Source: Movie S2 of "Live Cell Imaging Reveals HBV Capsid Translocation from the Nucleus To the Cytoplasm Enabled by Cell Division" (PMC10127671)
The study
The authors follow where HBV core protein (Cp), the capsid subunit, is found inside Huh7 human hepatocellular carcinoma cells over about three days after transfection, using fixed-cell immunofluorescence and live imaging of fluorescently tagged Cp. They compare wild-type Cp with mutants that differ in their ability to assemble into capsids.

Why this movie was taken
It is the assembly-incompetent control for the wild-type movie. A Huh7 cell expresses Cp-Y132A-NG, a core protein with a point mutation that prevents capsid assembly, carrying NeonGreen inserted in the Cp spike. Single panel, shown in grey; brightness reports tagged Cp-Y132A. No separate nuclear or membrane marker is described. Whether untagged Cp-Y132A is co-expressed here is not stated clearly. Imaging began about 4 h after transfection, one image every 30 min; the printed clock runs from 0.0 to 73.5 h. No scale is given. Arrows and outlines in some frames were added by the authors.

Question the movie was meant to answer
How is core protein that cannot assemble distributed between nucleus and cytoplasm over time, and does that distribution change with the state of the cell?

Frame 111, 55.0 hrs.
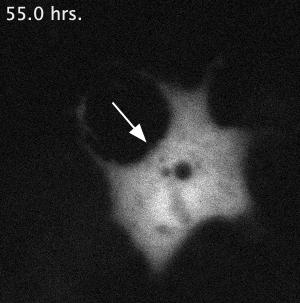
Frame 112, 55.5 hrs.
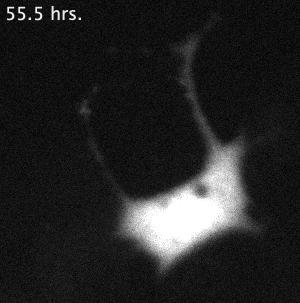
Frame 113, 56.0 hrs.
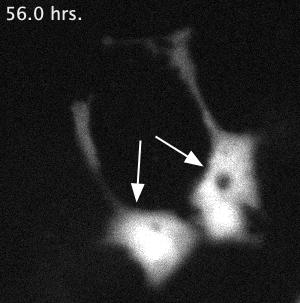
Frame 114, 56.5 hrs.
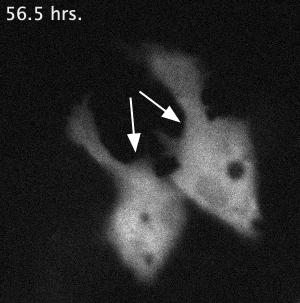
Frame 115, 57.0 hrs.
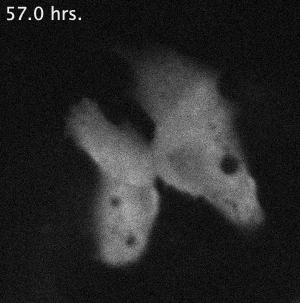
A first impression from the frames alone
The moderate nuclear enrichment of the assembly-incompetent core protein is lost at mitosis and does not clearly return for about 17.5 h. Frames: a compact zone about twice as bright as the cytoplasm persists to 54.0 h and loses its border by 54.5 h. After cleavage at 56.0 h, dim ovals (about 0.8 of the cytoplasm by the earlier note) appear at 56.5 to 57.0 h. Later contrast is weak and inconsistent. Knowledge: envelope breakdown mixes soluble pools, and import normally restarts within hours of envelope resealing. Y132A should not form capsids that trap core protein in the cytoplasm. Inference: the mother's enrichment may depend on cell-cycle stage, on import or retention switched by phosphorylation of the C-terminal tail, or on a binding partner missing in early G1. It need not depend on assembly.

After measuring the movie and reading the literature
Unassembled viral protein is not immediately nuclear again
In the one dividing cell filmed, a hepatitis B core protein that cannot build shells loses its roughly twofold nuclear excess at division and neither daughter regains it at once, although the paper's text says it returns immediately; a slow, partial return is suggested but not proven.

Limits first. This is one division with two daughters, unmarked nuclei and no optical sectioning, and the decisive test, a marked confocal nuclear/cytoplasmic ratio in many cells, cannot be run here.

Hepatitis B core protein has a nuclear import signal. The movie follows a version that cannot assemble, the control for the claim that capsids spilled at mitosis are held in the cytoplasm. Before division the nucleus outlined by the authors is two to three times brighter than distal cytoplasm, and brighter than a wide ring in 23 of 23 frames, median 1.86. At 54.5 h the border vanishes while total signal stays level. The loss is real.

In the first hours afterwards, the nuclear region is dimmer than a surrounding ring in 8 of 8 frames for the right daughter and 6 of 6 for the left. The first reader's value of 0.8 fits only one of two daughters; the other is 0.96. A wider ring gives 0.96 and 0.94. Random positions in the same cells are as dim 5.5% and 11.5% of the time, so true depletion is suggestive only. What is robust is that no twofold excess reappears in those hours.

Ratios then drift upward in both daughters, to about 1.2-1.3. But random positions reach the late values 12% and 35% of the time, and the daughters now overlap. Late wide-ring ranges overlap the mother's lower end. The first reader's wording, that enrichment does not clearly return, is therefore fair, while a true absence of return is unsupported; the authors' curve shows a late nuclear excess.

The paper's text says that Y132A 'immediately' re-accumulates, citing this movie. Neither the pixels nor the authors' own curve, where the lines coincide until about 61-62 h, supports that word. The broader contrast survives: at 43.5 h, 3 h after division, wild-type daughter nuclei are about 0.62, and 0.68-0.79 at 51.5-54.5 h, while readable V124W nuclei are 0.36-0.49.

Slow import after mitotic mixing is the simplest account, but geometry is a serious rival and a cell-cycle switch is untested. Fixed Y132A cells are nearly all nuclear-enriched at 24, 48 and 72 h, so no general prolonged exclusion is claimed. The use of the result is narrow: the control does not show immediate return in this division, so some delay may not require assembly.

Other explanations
1. Cell geometry (thickness, spreading, overlap of the two daughters, tracking) makes most of the ratio course after division: about 30%. For: the random-position test and ring dependence. Against: the ratio is below 1 in 8 of 8 and 6 of 6 early frames, with an oval outline. It could also hide a return that did occur.
2. Cell-cycle-gated import or retention (tail phosphorylation, missing G1 partner), the first reader's inference: about 15%. No cycle reporter; a gradual drift needs no switch; the source cites nuclear accumulation of core protein at G0/G1, which does not favour it.
3. The bright zone before mitosis is only thick cytoplasm: about 5%. Against: sharp border, authors' outline, sudden loss; fixed DAPI-stained cells are nuclear-enriched.
4. Bleaching, rescaling, degradation: unlikely, total signal unchanged.

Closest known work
Nearest: PMC10127671 (source, opened): same movie and a plotted curve that already contains the delay; new here is only the measured disagreement with the word 'immediately', and its limits.
PMC8545122 (opened at matching passages): core protein location depends on time and concentration; Y132A dimers nucleolar plus cell-wide. Same mutant; no post-division tracking in the passages returned.
PMC13629346 (opened at matching passages): core protein under an assembly modulator; no post-mitotic timing there.
PMC12440036 (abstract opening only): envelope and pore rebuilding after mitosis, general background.
Yeh et al. on cell cycle and core protein: known only as cited by the source; not found by search.

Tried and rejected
A firm 'parity at 7-9 h, then partial enrichment' was my first reading; the random-position test does not support it as more than a trend, so it is withdrawn to a suggestion. The narrow ring falls partly inside the mother's nucleus (including 0.87 at 40.5 h, where an interpolated centre is probably off), so distal discs and a wide ring were used. Frame 141 (70.0 h) gave 0.77 or 0.89 for the right daughter, against the rise; probably tracking or focus, excluded from a check but kept in checks. WT upper-daughter values in a check and V124W 1.28 in a check came from misplaced centres or rings; WT 1.06 at 58.5 h is uncertain and, if right, means WT also nears parity about 18 h after division. Local-contrast maps become ambiguous after about 64 h. No rate was fitted.

